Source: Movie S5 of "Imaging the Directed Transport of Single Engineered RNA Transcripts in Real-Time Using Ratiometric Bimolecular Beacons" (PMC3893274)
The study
The authors test ratiometric bimolecular beacons (RBMBs), synthetic hairpin oligonucleotide probes, as a tool to see single engineered RNA transcripts in living cells and to analyse how they move. An RBMB's reporter dye is quenched until the probe binds its target RNA.

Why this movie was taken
It is an example of one tracked transcript. Human fibrosarcoma HT1080 cells stably express GFP RNA with 96 tandem RBMB target sites in the 3′-untranslated region. RBMBs were delivered by microporation, and cells were seeded on poly-d-lysine-coated glass and typically imaged 1 to 2 h later at 37°C. Grey shows the far-red reporter dye CF640R; discrete bright spots are taken as individual transcripts, each binding up to 96 probes. The blue line is the computed track of one transcript, drawn over the cell image. Single panel, wide-field fluorescence, 100× oil objective; 32 frames about 0.28 s apart, with the printed clock running from 0.00 to 8.68 s. Scale bar 10 µm.

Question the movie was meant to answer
How does the tracked RNA transcript move through the cell over time, and what is the shape of its path?

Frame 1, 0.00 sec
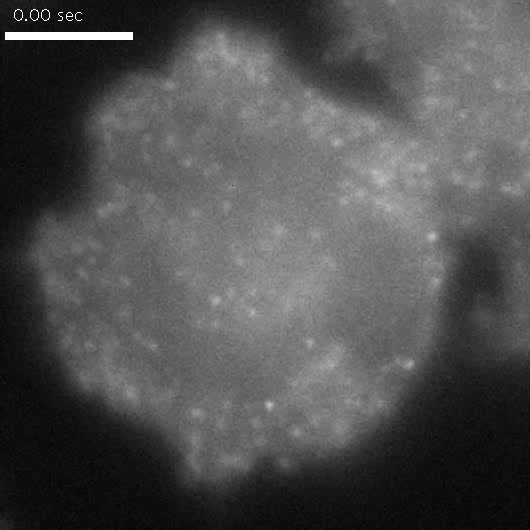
This HT1080 fibrosarcoma cell carries an engineered messenger RNA, GFP with 96 beacon sites in its 3′-untranslated region. After export from the nucleus, such a transcript exists as a large ribonucleoprotein particle. In other mammalian cells, these particles mostly diffuse through crowded cytoplasm, are confined or tethered by cytoskeleton, membranes or ribosomes, and sometimes ride motors along microtubules at roughly a micrometre per second. Beacon binding unquenches CF640R, so one transcript bearing many probes can outshine the diffuse signal. The experiment asks which of these behaviours one particle shows over nearly nine seconds: a compact wandering path, confinement, or long straight runs.

At the start, the cell is well spread, about 30 µm across with broad lobes, and touches a neighbour. Dozens of puncta of unequal brightness are scattered through it, many near the margin, consistent with transcripts distributed through the cytoplasm; some dimmer ones may be out of focus or carry fewer probes, and some could be probe trapped in vesicles. The haze between them probably combines out-of-focus RNA, unbound probe and autofluorescence. In the left lower cytoplasm, one punctum looks drawn out into a short streak, perhaps neighbouring particles or motion during exposure. No track has accumulated yet, so a single frame cannot reveal movement.

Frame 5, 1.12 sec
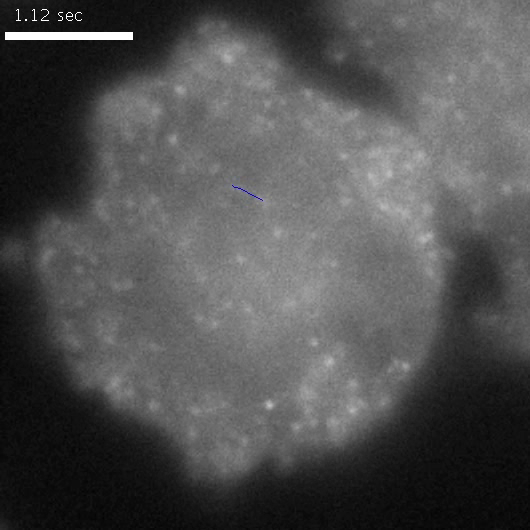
The tracked transcript is moving in one direction, which looks more like transport than confined wandering. Its path is nearly straight, about 2.6 µm long in 1.12 s and without a reversal, ending near a faint punctum. The steps lengthen from only a few tenths of a micrometre to roughly 1.2 µm in the last 0.28 s, so the average is about 2.3 µm/s and the last step is above 4 µm/s.

Probably the ribonucleoprotein particle has engaged a motor on a microtubule, perhaps after a brief weakly bound phase. The speed is above the usual 1 µm/s but within reach of fast runs seen in other cells. With only four steps, a chance run of fast diffusion, or a tracking link to a neighbouring particle, remains possible.

Some other particles, such as the bright one near the lower margin, barely move, consistent with tethering or confinement. Their stability also argues against whole-cell drift as the cause of this run.

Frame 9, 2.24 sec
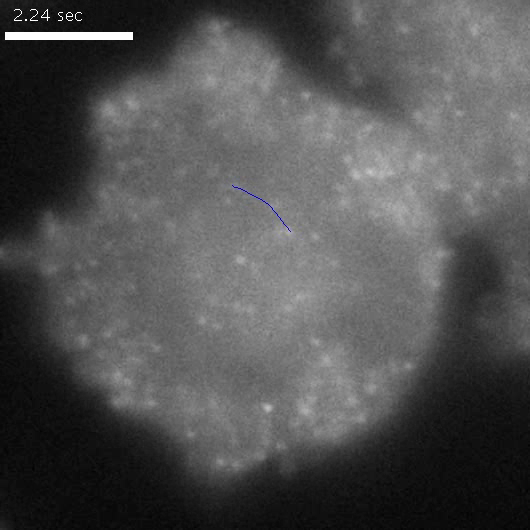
The transcript keeps travelling directionally, which strengthens the case for active transport. It adds about 3.3 µm in 1.12 s, with steps of roughly 0.5, 0.9, 0.8 and 1.1 µm and no reversal. After the 1.40 s position its path bends about 25° toward the lower right part of the cell, then straightens. Eight successive steps now add up to nearly 6 µm of net displacement, more than twice what free diffusion with similar step sizes would typically give.

The ribonucleoprotein particle is probably motor-driven along a curved microtubule, or switched tracks where two cross; no filaments are labelled, so a carrier vesicle or local flow is not excluded. Averaging about 2.9 µm/s, it is fast for one motor type. The earlier step above 4 µm/s was followed by slowing, so it was not steady acceleration.

The particle now nears a dimmer, almost stationary punctum, and their blurred images overlap, making its identity less certain. The bright punctum near the lower margin hardly moves.

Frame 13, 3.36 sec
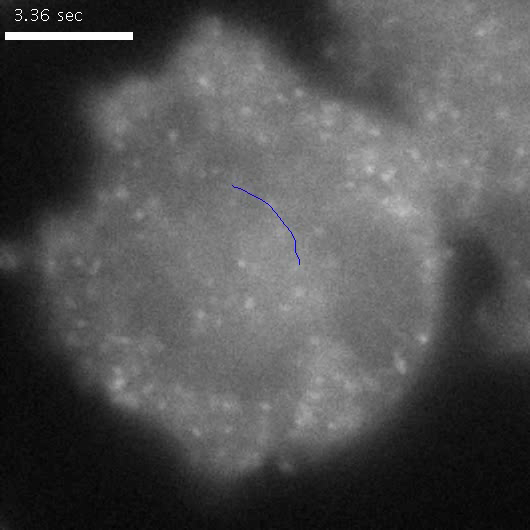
The transcript keeps moving the same way but slows at the end, as if its carrier met resistance, paused or began to detach. It advances about 0.8 µm in each of three steps, then only about 0.3 µm, roughly 1 µm/s, in the last 0.28 s. One short step cannot separate these from ordinary step-to-step variation.

The heading keeps turning the same way, by about 60° since the start, drawing a broad arc. Its net displacement is about 8 µm over 8.6 µm of path, so free diffusion is now even less likely. A curved microtubule would probably guide such a path, although small kinks in the newest part may reflect localisation error or track switching.

The dim, nearly stationary punctum from the previous note stays behind as the track moves on, easing the concern that tracking had jumped onto it. The moving particle is faint, however, so its identity still rests partly on the linking.

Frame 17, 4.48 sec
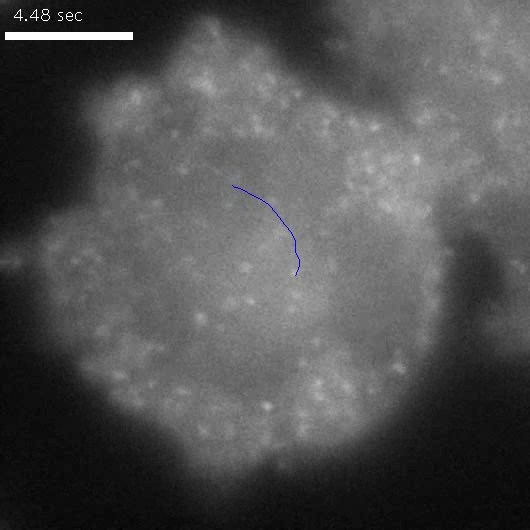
The transcript has nearly stopped, so the slowing that looked ambiguous at 3.36 s was a real change of state. Its steps shrink from about 0.4 and 0.3 µm to roughly 0.1 µm twice, near the localisation error. It advances only about 0.9 µm in 1.12 s, against 3.3 µm earlier, and does not reverse. A faint punctum now sits at the tip of the track, which supports its identity; slower movement would blur it less.

The particle's heading has swung through roughly 90° since the start, extending the arc to a slight hook. Freely diffusing RNA would be unlikely to make a long one-way run and then hold still, so I favour a motor-driven run followed by a pause. The motor probably stalled at an obstacle or filament crossing, or released its cargo to a local tether. Unlabelled filaments leave these unresolved, and a pause this short does not show that the transcript has reached a destination.

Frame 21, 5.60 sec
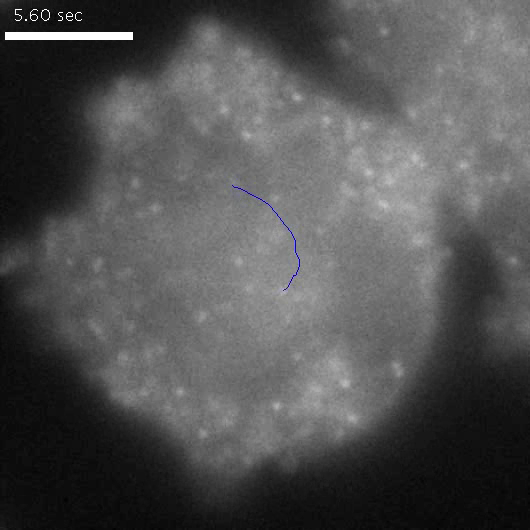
The transcript's stop was only a pause: it leaves the spot and moves on, with a faint punctum still at the track tip. After one more short step of about 0.2 µm, it advances roughly 0.4, 0.6 and 0.4 µm, near 1.7 µm/s, slower than the first run. It does not turn back, and its heading keeps rotating the same way, now well over 100° from the start. Net displacement is about 9 µm over 11 µm of path.

The resumption weakens the idea that the cargo was released to a lasting tether. A motor complex probably re-engaged the same curved filament or a crossing one. These steps alone are small enough for diffusion; the consistent heading is what favours transport.

The bright punctum near the lower margin, nearly still until now, shifts about 0.8 µm the opposite way sideways, while another in the left lower cytoplasm holds its place. Such unlike behaviour argues against whole-cell drift and suggests the first particle was only loosely held.

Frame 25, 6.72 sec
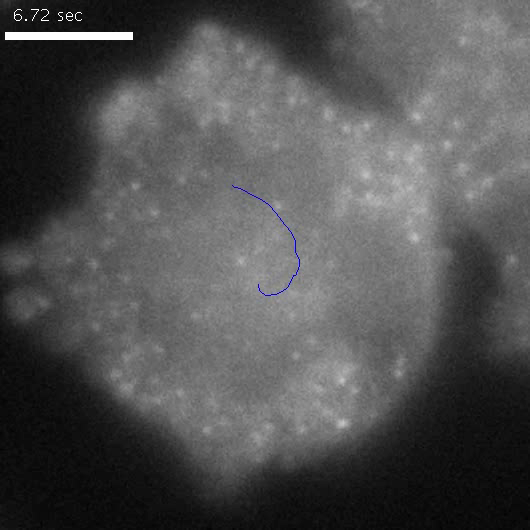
The transcript turns back on itself, so the earlier picture of one smooth, curved filament becomes harder to hold. It moves in steps of about 0.6 to 0.9 µm, roughly 2.5 µm/s, but its heading swings through over 100° in the same sense, tightening the arc into a hook. Path length grows to about 14 µm, while net displacement falls from about 9 to 8 µm.

The hook's radius is only about 1 µm, sharp for a microtubule, although cellular filaments can buckle this tightly. The particle may have switched crossing filaments, or detached and diffused. A separate punctum about 2 µm away stays still, which argues against bulk flow carrying both. A spot travels with the track tip through 6.44 s and becomes indistinct only at 6.72 s, probably from motion blur or defocus, so identity is least secure at this one point.

At the left margin a rounded lobe, faint at 5.60 s, brightens and widens to about 3 µm, probably a membrane bleb inflating, or an existing lobe entering focus; it does not explain the transcript's turn. The bright punctum near the lower margin fades almost in place, more like leaving the focal plane than being carried off sideways.

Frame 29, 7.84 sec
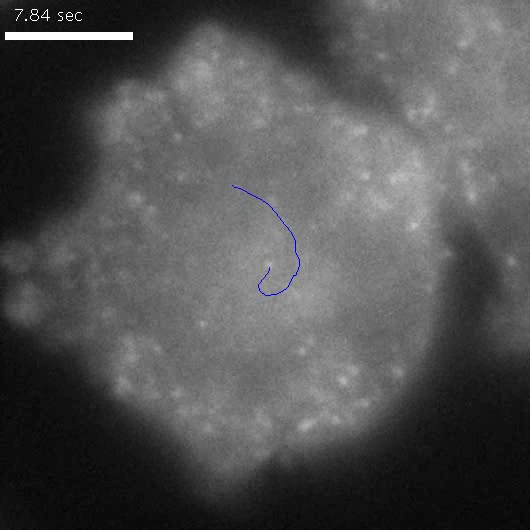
The transcript finishes turning back, then stops for a second time, so its motion is stop-and-go. It takes two steps of about 0.6 to 0.7 µm (roughly 2.3 µm/s) back toward its starting side, then two of only about 0.1 to 0.2 µm. These last are near localisation error, as in the first pause. A clear punctum now sits at the tip. It reappears beside the tip at 7.00 s, moves with it and brightens as it slows; no spot occupied this stopping place beforehand, so the tracker probably did not jump onto a stationary neighbour. The link at 6.72 s, where the spot was indistinct, remains the weakest.

Its heading has turned more than 250° in one overall sense. Path length is about 15 µm while net displacement shrinks to about 7 µm. One smooth microtubule is an unlikely guide for all of this; probably the particle switched between crossing filaments, with a stall or local tethering now. Transport alternating with diffusion would also fit, especially since the hook.

The lobe at the left margin persists, so it was not a one-frame fluctuation.

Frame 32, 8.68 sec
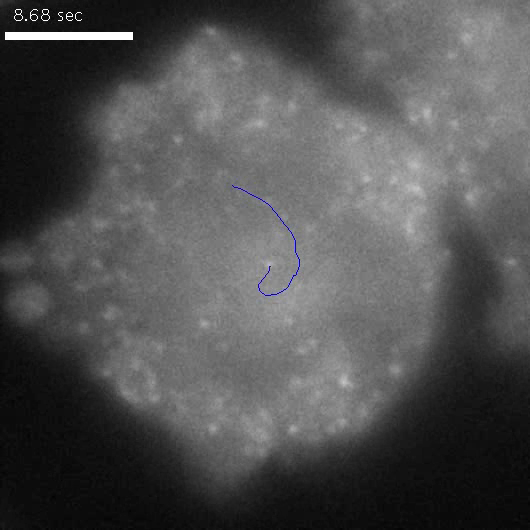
The transcript stays held: it has moved only about 0.1 to 0.2 µm in 0.84 s and has been nearly still for roughly 1.4 s. This second stop lasts at least as long as the first, which also held for a little over a second, and the movie ends before any release. The particle is probably tethered locally or waiting on a stalled motor, since free diffusion at its earlier step sizes would have carried it away. The punctum at the tip persists throughout and stays bright, as expected when motion no longer blurs it. It is not the still punctum seen about 2 µm away at 6.72 s: that one was a separate spot, which has since faded at its own place.

The path is a broad arc ending in a tight hook, about 15 µm long for 7 µm of net displacement, with directed runs broken by two stops. It leads inward, from roughly 6 µm to 2 µm from the cell's centre in projection. Inward travel would fit transport toward microtubule minus ends, but that is a guess, as no filaments or centrosome are marked. The early run most resembles transport; the hook leaves filament switching and diffusion open. Nothing here shows that the transcript has reached a destination.

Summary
An exported messenger RNA travels as a ribonucleoprotein particle that can diffuse, be tethered or be carried by motors. Here one GFP transcript, lit by CF640R beacons, leaves its starting position in a gently curving run (0–2.24 s, about 6 µm, averaging 2–3 µm/s). It bends gradually, slows from about 3.36 s and holds almost still for a little over a second, including 4.48 s. It moves again from about 5 s, reaching about 9 µm net displacement, then hooks back on itself (6.72 s). From about 7.3 s to the end it is nearly still. Overall it moves inward, from about 6 µm to 2 µm from the cell's centre in projection. Motor transport interrupted by pauses probably explains the early run; filament switching, or detachment and diffusion, could explain the hook. In other human cells directed mRNAs average about 1.3 µm/s and also pause [PMC12700784], so this run is fast. Other puncta behave differently over the same seconds, some staying put, so whole-cell drift is not the cause. A faint spot travels with the track tip almost throughout and is least distinct in the hook at 6.72 s. No spot occupied the final stopping place before the transcript arrived, which supports its identity there.

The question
Largely answered for this one particle's path, not for its mechanism. The transcript moves stop-and-go along a broad arc ending in a tight hook of about 1 µm radius, turning mostly the same way, with about 15 µm of path for 7 µm of net displacement. The 1.12–2.24 s frames show the directed run, 4.48 s the first pause, 6.72 s the hook and 8.68 s the final stop. The run to 3.36 s covers about 8 µm net, where a random walk with the same steps would typically give about 3 µm. But this is one chosen example, in two-dimensional projection, sampled every 0.28 s without labelled filaments. It cannot prove motor transport or show how typical such paths are.

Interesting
1. The cell shows two rounded lobes at its left margin: one emerges within the first 2 s, and another, from about 5 s, is about 3 µm wide by 6.72 s and stops brightening by about 8 s. They are probably blebs, perhaps reflecting cortical weakness after microporation or recent seeding; moderately sure. Filling in about 3 s is quick beside the 10–30 s usual for bleb expansion [PMC4632591], so an existing lobe swinging into focus is possible. Membrane and actin labels, z-stacks, unporated controls and a myosin inhibitor would test this.

2. The bright punctum near the lower margin stays almost still until about 5 s, shifts 0.8–0.9 µm over roughly a second, then fades almost in place and is lost by 6.72 s. It may have been released from a tether and moved out of the focal plane, though loss of its probe signal is possible; low confidence. Three-dimensional tracking, with puromycin or actin disruption, would distinguish translation from cytoskeletal anchoring.

3. Detectable puncta are more than twice as dense in the outer 3 µm of the cell as in its interior, and smooth areas, notably on the inner right side, hold few. The tracked transcript runs through this sparse interior. A smooth area could be the nucleus, with the transcript passing over or under it, or simply thicker, out-of-focus cell; low confidence. A DNA stain, z-stacks and RNA FISH would show whether transcripts are truly sparse there.

